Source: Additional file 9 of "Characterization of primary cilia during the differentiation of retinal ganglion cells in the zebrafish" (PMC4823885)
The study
The authors describe primary cilia in the developing zebrafish retina by live confocal and electron microscopy. They also knock down two genes needed to build and maintain cilia, elipsa and ift88, with splice-blocking morpholinos, and examine retinal development.

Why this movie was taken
It is part of the blastomere transplantation experiments. Cells from an uninjected atoh7:gap-GFP donor were placed at blastula stage into an atoh7:gap-RFP host injected with both morpholinos (6 ng each). The live, anaesthetised host retina was filmed from around 30 hours post-fertilization. Green: donor cell membranes; magenta: host (morphant) cell membranes. Both reporters use the atoh7 promoter, active in retinal ganglion cell progenitors and neuroblasts, and in some other retinal cell types. Single panel, a 3D projection of a confocal stack; labels mark the apical (top) and basal (bottom) sides. The clock, in hrs:min, runs from 00:00 to 11:30, apparently 15 min per step. No scale bar is visible in the frames provided.

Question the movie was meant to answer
How do untreated donor cells and morphant host cells behave and differentiate over time in the same retina?

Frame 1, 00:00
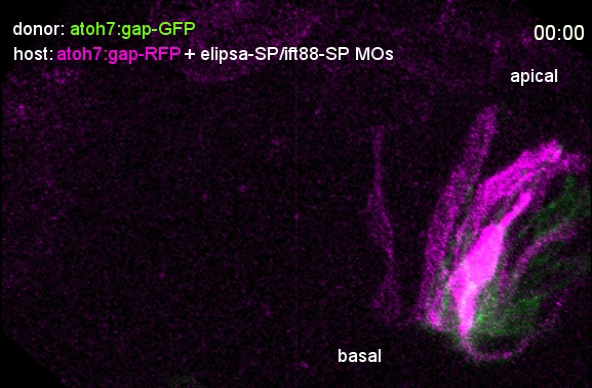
The system is the early zebrafish retina, a pseudostratified neuroepithelium whose progenitors span from the apical surface, facing the pigment epithelium, to the basal surface, facing the lens. Retinal progenitors normally divide apically and carry their primary cilia there. In other work, newborn ganglion cells move their somata basally while keeping an apical process, and the axon extends from the basal end as that process detaches (PMC3087191). The atoh7 transcription factor is needed for ganglion cell fate, and zebrafish retinal neurogenesis begins at about 28 hours post-fertilization (PMC7679139), then spreads as a wave.

Donor cells can build cilia normally, while the host's Elipsa and Ift88, both used for intraflagellar transport, are knocked down. Sharing one retina helps separate a cell's own need for cilia from effects of a delayed environment. Cilia themselves are not labelled.

Neurogenesis has just begun here: atoh7 reporters mark a cluster at one side and a single faint, isolated host cell beside it, while most of the retina remains dark. Host RFP cells still stretch between the two surfaces, and one especially bright cell has a basally placed soma with an apical process, probably a ganglion cell in translocation. A thin RFP process curving along the basal side may be an early axon. Donor GFP is fainter, so those cells may have switched on the reporter more recently, although reporter strengths may differ.

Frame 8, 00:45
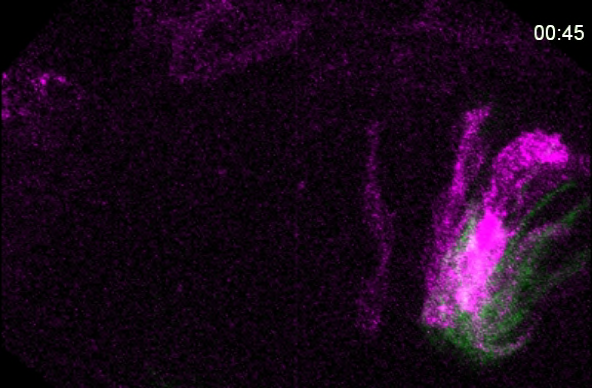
The bright host cell's apical process is thinning, a step expected as a newborn ganglion cell prepares to detach. The thick part shortens within the first 15 minutes, and by 00:30 the soma is blunt-topped and still basal. Fine host strands continue to rise from its apical end, however, and these may be a thinned remnant of the process or membranes of neighbours, so detachment is not shown. The thin RFP process still curves along the basal side and at 00:30 joins the base of this soma, which strengthens the case that it is this cell's axon.

Another host cell, or a small group that already reached the apical side at 00:00, gathers into a swollen body there by 00:45. The body is arched rather than spherical, so rounding before an apical division is only one possibility, and no division is visible. Donor cells intermingle basally and keep slender apical processes, two of them long and ending in small swellings near the apical side, so most of these cells are probably still attached.

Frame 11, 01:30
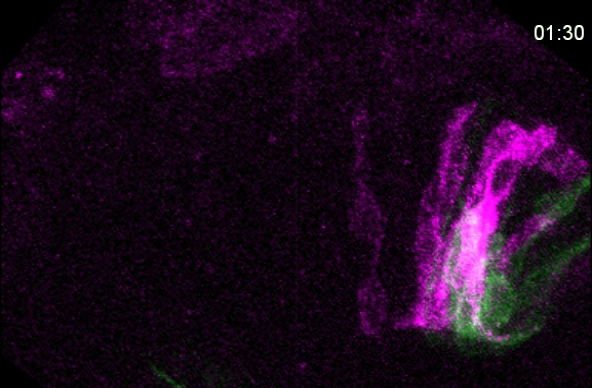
Donor cells in the cluster begin to withdraw from the apical side. Two slender apical processes, still long at 01:00, shorten after 01:15, and by 01:30 one is a short stub and the other can no longer be traced. Apical retraction is expected of newborn ganglion cells, although a process could also have left the projected volume. Below them a donor soma becomes distinct as a rounded GFP outline, consistent with a ganglion cell settling basally, while donors at the outer edge of the cluster still extend apically.

The bright morphant cell remains, or is again, linked to the apical side. From 01:15 slender processes connect its tapering top to the swollen host body, which now has two lobes. One of them is probably its own apical process, kept or regrown, and the other may belong to an overlapping neighbour. Two sisters after an apical division would also fit, but no spherical stage or separation is seen and more than one host strand lay there from the start.

At the basal edge of the cluster, a host cell puts out a short lateral process by 01:30, possibly an early axon.

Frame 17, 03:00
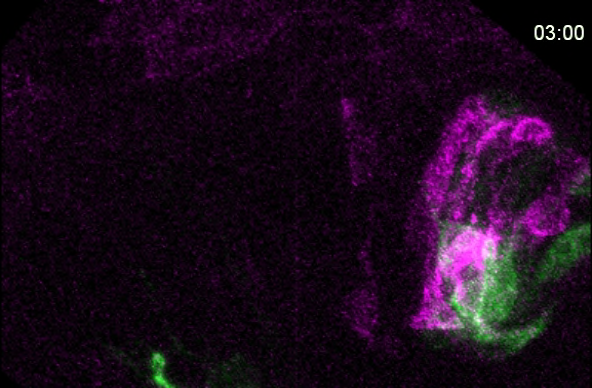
The bright morphant cell again loses most of its apical link. Its apical process shortens and thins from 01:45, only fine strands remain by 02:30, and by 03:00 the soma is compact in the basal layer with faint host strands still above it. Detachment normally frees a ganglion cell from its neuroepithelial attachment. This host cell apparently approaches that step despite the knockdown, though a remnant could persist and residual cilia cannot be excluded.

Beside it, another host cell gathers into a rounded soma midway through the epithelium by 02:45, possibly on its way basally. The isolated host profile now shows two swellings joined by a faint thread, and the upper one shifts apically, as a nucleus would before division; two overlapping cells are equally possible.

Central donor apical processes are no longer visible by 02:15, and donor somata crowd together basally. Their curved basal processes become more prominent, probably as axons extend. Far from the cluster, a donor process brightens and gains a bulbous tip; its origin is unclear. Fine donor strands appear near it by 02:30, the first sign of other labelled donor cells outside the cluster. The host's short lateral process has withdrawn, weakening its reading as an axon.

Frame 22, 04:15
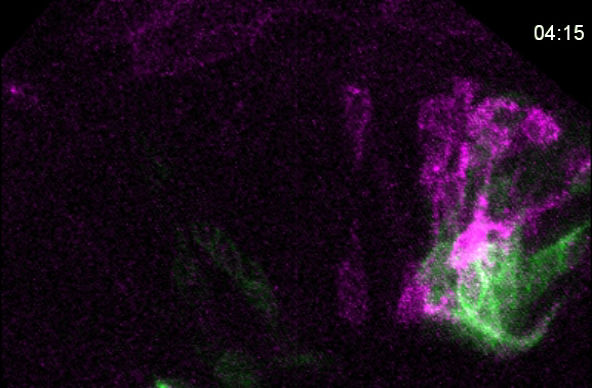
Neurogenesis is spreading through the retina: between the main cluster and the far side, where fine donor strands could already be seen, spindle-shaped donor cell bodies become visible at about 03:30 and brighten steadily to 04:15. They have probably switched on atoh7 recently, following the wave, though GFP must accumulate before it is visible. No comparable host bodies appear among them yet.

The bright morphant soma stays basal but loses its compact shape, and by 04:15 has short apical and lateral projections. These could be early dendrites or a regrown apical process, so its detachment remains unproven; overlapping cells could also contribute. The neighbouring host soma elongates from 03:15 and is reduced to a thin strand reaching toward the bright soma, consistent with basal translocation, although it may have left the projected volume.

Another host cell rounds up apically by 03:30, as before mitosis, but no daughters resolve. The isolated host cells have not divided either. Donor axons form a clearer basal arc, while the distant donor process lengthens briefly at 03:15, then shortens, as an exploring neurite might, though it lies at the edge of the recorded volume.

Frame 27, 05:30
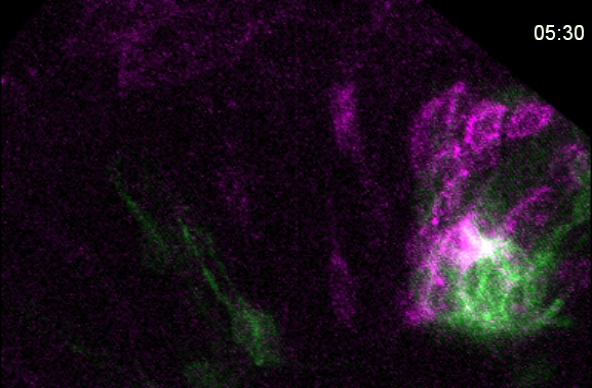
Donor neuroblasts outside the main cluster move their somata basally while still anchored: from 04:30 to 05:30 a GFP-outlined body descends, trailing thin apical processes. This is the tethered translocation expected of newborn ganglion cells. Two outlines at 04:45 and two parallel apical strands at 05:30 suggest that at least two donor cells overlap here. A neighbouring donor soma keeps its depth and its apical process. A first faint host profile appears midway through the epithelium in this region by 05:30, about two hours after the donor bodies.

The upper isolated host cell rounds into a sphere at the apical side by 04:30, stays compact at 04:45, then elongates from 05:00 and tapers basally. This fits mitotic rounding and re-extension, so these morphants probably still divide apically, but two daughters never resolve; a division along the viewing axis could hide one. The basal body persists throughout, which supports two cells rather than two swellings of one.

In the cluster, two host bodies lie end to end beneath the apical surface at 04:30, and a ring-shaped one lies deeper at 04:45 before it is lost. A rounded host soma sits beside the bright one by 04:45, but on the opposite side from the translocating neighbour's strand, so it is probably another cell. The bright soma keeps short, changing projections, and its detachment remains unresolved. The donor axon arc becomes less distinct, without clear evidence of retraction.

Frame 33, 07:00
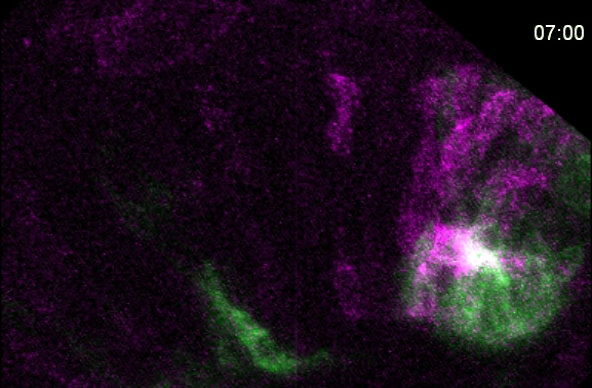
The donor cells outside the cluster are moving from translocation into early ganglion cell differentiation. Their GFP-labelled profile stays basal, lengthens and brightens from 06:00, partly because two bodies overlap. Paired apical strands are still present at 06:15, and the remaining one shortens sharply between 06:30 and 06:45. At 07:00 the basal end bends and sends a thin process along the basal surface toward the cluster, probably a new axon. A faint apical remnant could persist below detection, so full detachment is not shown.

Faint host profiles become more numerous between these cells and the cluster through 06:45. Morphant cells there are probably switching on atoh7, visibly later than the donors, although RFP could take longer to accumulate.

In the cluster, the bright morphant soma remains at the apical edge of the crowded donor somata and extends a short lateral process at 06:30, which has largely faded by 07:00. Such brief probing is expected of early dendrites, but overlapping membranes could mimic it. Two rounded host bodies seen apically at 05:30 give way to more elongated profiles by 06:00. They may be cells re-extending after division, though neither can be traced reliably. The isolated upper host cell stays apical without resolving into daughters, while its basal neighbour dims.

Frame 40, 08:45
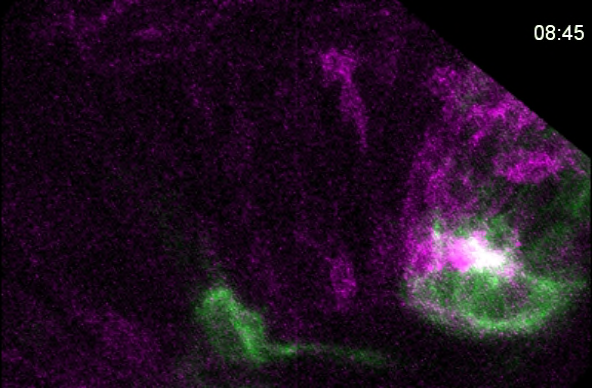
The donor pair outside the main cluster is producing at least one polarized ganglion cell, whose axon lengthens while an apical process is still present. The visible axon nearly doubles in length between 07:00 and 07:45, then changes little to 08:45. The slender body broadens into a rounded basal profile by 08:15, partly because a second, dimmer donor body lies against it. A fine apical strand, still clear at 08:15, is barely detectable by 08:45, so at least one of these cells stayed tethered past 07:00. In other work, zebrafish ganglion cell axons also emerge basally as the apical process detaches (PMC3087191).

In the cluster, the bright morphant soma re-extends a lateral process along the apical border of the donor somata from 07:15, longest at 07:45, with short apical spikes. From 08:00 donor membranes form a fringe in the same zone. These are probably early dendrites, perhaps starting the inner plexiform layer, so the bright mixed region may include neurites as well as a soma. Donor membranes also concentrate along the basal arc, probably as axons.

Host signal begins to rise across the basal retina by 08:15, as more morphant cells apparently switch on atoh7. The isolated upper host cell stays apical and tapers basally by 08:45. Its basal neighbour briefly shows a thin apical strand at 08:15 to 08:30, so some morphant cells appear to retain or re-extend apical processes.

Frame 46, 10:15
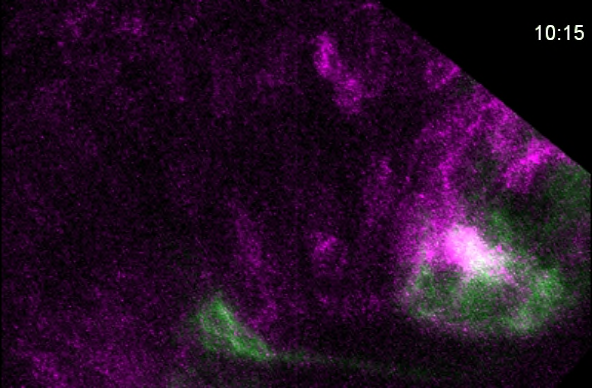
At least one cell of the donor pair is now a young ganglion cell whose axon is growing again. The thin process lengthens along the basal surface from 08:45 and reaches beneath the main cluster by 10:00, probably heading for the optic nerve exit. Its apical strand can no longer be followed after about 09:15, consistent with detachment, while the soma narrows toward the axon by 10:15. The two-lobed outline at 09:15 again fits two overlapping donor bodies.

Morphant neurogenesis is now spreading through the host. Host RFP climbs across the basal retina while the adjoining lens side stays nearly dark, and additional host profiles become distinct beside the donor cells from about 09:45. Morphant cells here have probably switched on atoh7 too, visibly later than their donor neighbours, although slower detection of RFP could add to the lag.

The isolated upper host cell shortens, re-extends, then shows two joined lobes by 10:00 to 10:15. These may be daughters, but no clear rounding precedes them.

In the cluster, host processes form a clearer apicobasal bundle reaching the bright region. The donor fringe apical to the somata fades by 09:30, and the host lateral process becomes harder to separate from the bright soma, so an early inner plexiform layer remains only a suggestion.

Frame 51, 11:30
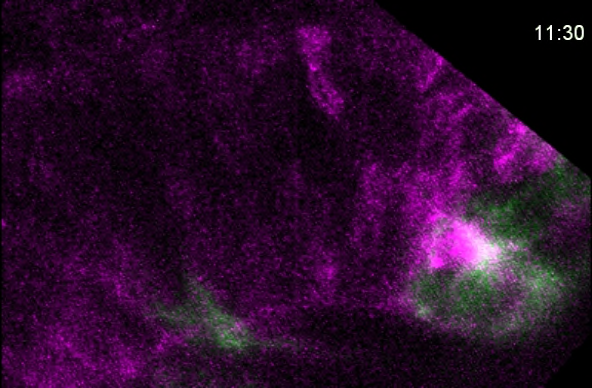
A donor ganglion cell is probably starting to form dendrites. The smooth, tapered donor soma blunts at 10:30, grows fuzzy short projections by 11:00, and by 11:15 to 11:30 has two diverging processes on its apical and lateral sides, opposite the axon. In other work, early ganglion cell dendrites also explore several directions before turning apically (PMC2988773). The second overlapping donor cell could mimic this branching. The axon's distal part becomes harder to follow, but donor cells in the cluster have dimmed too, so bleaching or drift out of the volume is at least as likely as retraction.

Host RFP now fills much of the basal retina with closely packed profiles, so the morphant wave of atoh7 expression has apparently passed through regions that earlier showed only donor cells.

The isolated upper host cell now resolves into two membrane-outlined bodies, joined by a narrow neck at 11:30. This supports two cells, possibly sisters, though their division was not seen.

In the cluster, host signal broadens beside the bright soma from 10:45, and a small compact host profile lies there by 11:15, perhaps another morphant soma settling; host processes still reach it from the apical side. A donor strand extends apically along its edge until 11:00, then fades. Morphant cells thus appear to reach the forming ganglion cell layer or its apical border, though residual cilia and differences in timing remain unresolved.

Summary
The early zebrafish retina makes ganglion cells from progenitors spanning its apical and basal surfaces. Newborn neurons move their somata basally, lose apical attachment and extend axons along the basal surface. Here, cilia-competent donor cells and morphant host cells shared one retina.

At 00:00, atoh7 reporters marked mainly one cluster, including a bright host soma with an apical process. Central donor cells withdrew their apical processes between 01:15 and 02:15. The host process thinned by 03:00, but later projections and overlapping membranes left its detachment unproven. Some host cells rounded apically (a clear sphere at 04:30), consistent with mitosis, although no division was resolved.

Outside the cluster, donor strands appeared by 02:30 and cell bodies by 03:30. A donor profile, probably two overlapping cells, moved basally by 05:30 while tethered and put out an axon by 07:00. The axon reached beneath the cluster by 10:00, after the last apical strand had faded at about 09:15. By 11:30 two processes opposite the axon were possibly dendrites. Host profiles appeared faintly in the same region from about 05:30, and host signal spread across the basal retina from about 08:00 to 11:30.

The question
The movie answers partly. Donor cells behave as expected of differentiating ganglion cells, and most of the sequence is visible in one donor pair (05:30, 07:00, 08:45, 11:30). Morphant cells switch on atoh7, span the epithelium, round apically and include at least one soma in or near the forming ganglion cell layer (00:00, 03:00, 11:30). Knockdown therefore does not block these early steps in every cell. No host cell is followed through translocation, detachment and sustained axon growth, however; the possible axon at 00:30 is lost among overlapping membranes.

The clearest difference is timing: outside the cluster, host bodies become visible at least two hours after donor bodies. In a second movie of the same design, host RFP likewise stays scarce while the donor clone spreads. In a control-morpholino transplant, by contrast, both donor RFP cells and the uninjected GFP host are broadly labelled from the start. In the reciprocal experiment one morphant donor cell first appears at about 03:30, within an uninjected host already well labelled, though other morphant cells there are bright from the start. This fits delayed differentiation of ciliary morphants, partly their own, but starting ages, positions and reporters differ between movies, and cilia are not labelled, so cell autonomy is not settled.

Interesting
1. The bright morphant soma, whose base reached the basal surface at 00:00, lies on the apical side of the donor somata at 08:45 and 11:30, and sends lateral processes along that border at 07:15 to 07:45. It could be a ganglion cell displaced by crowding, or another atoh7-lineage cell such as an amacrine. Its position is fairly clear, its identity uncertain. Sparse labelling with ganglion and amacrine markers, in control and morphant hosts, would test this.

2. The isolated apical host cell becomes two connected bodies by 11:30, both far from the ganglion cell layer. These might be sisters taking another fate, perhaps photoreceptors, or delayed neurons. Confidence is low, since no division was seen. A nuclear label, longer tracking and fate markers would decide.

3. Donor cells light up before morphant neighbours in the same region (03:30 against about 05:30), although host RFP was the brighter reporter in the first cluster. A delay in the morphants could explain this without any block of neurogenesis. Confidence is moderate, because reporter maturation and depth could contribute. Swapping the reporters, and a control-morpholino host with the same RFP reporter, would test it.

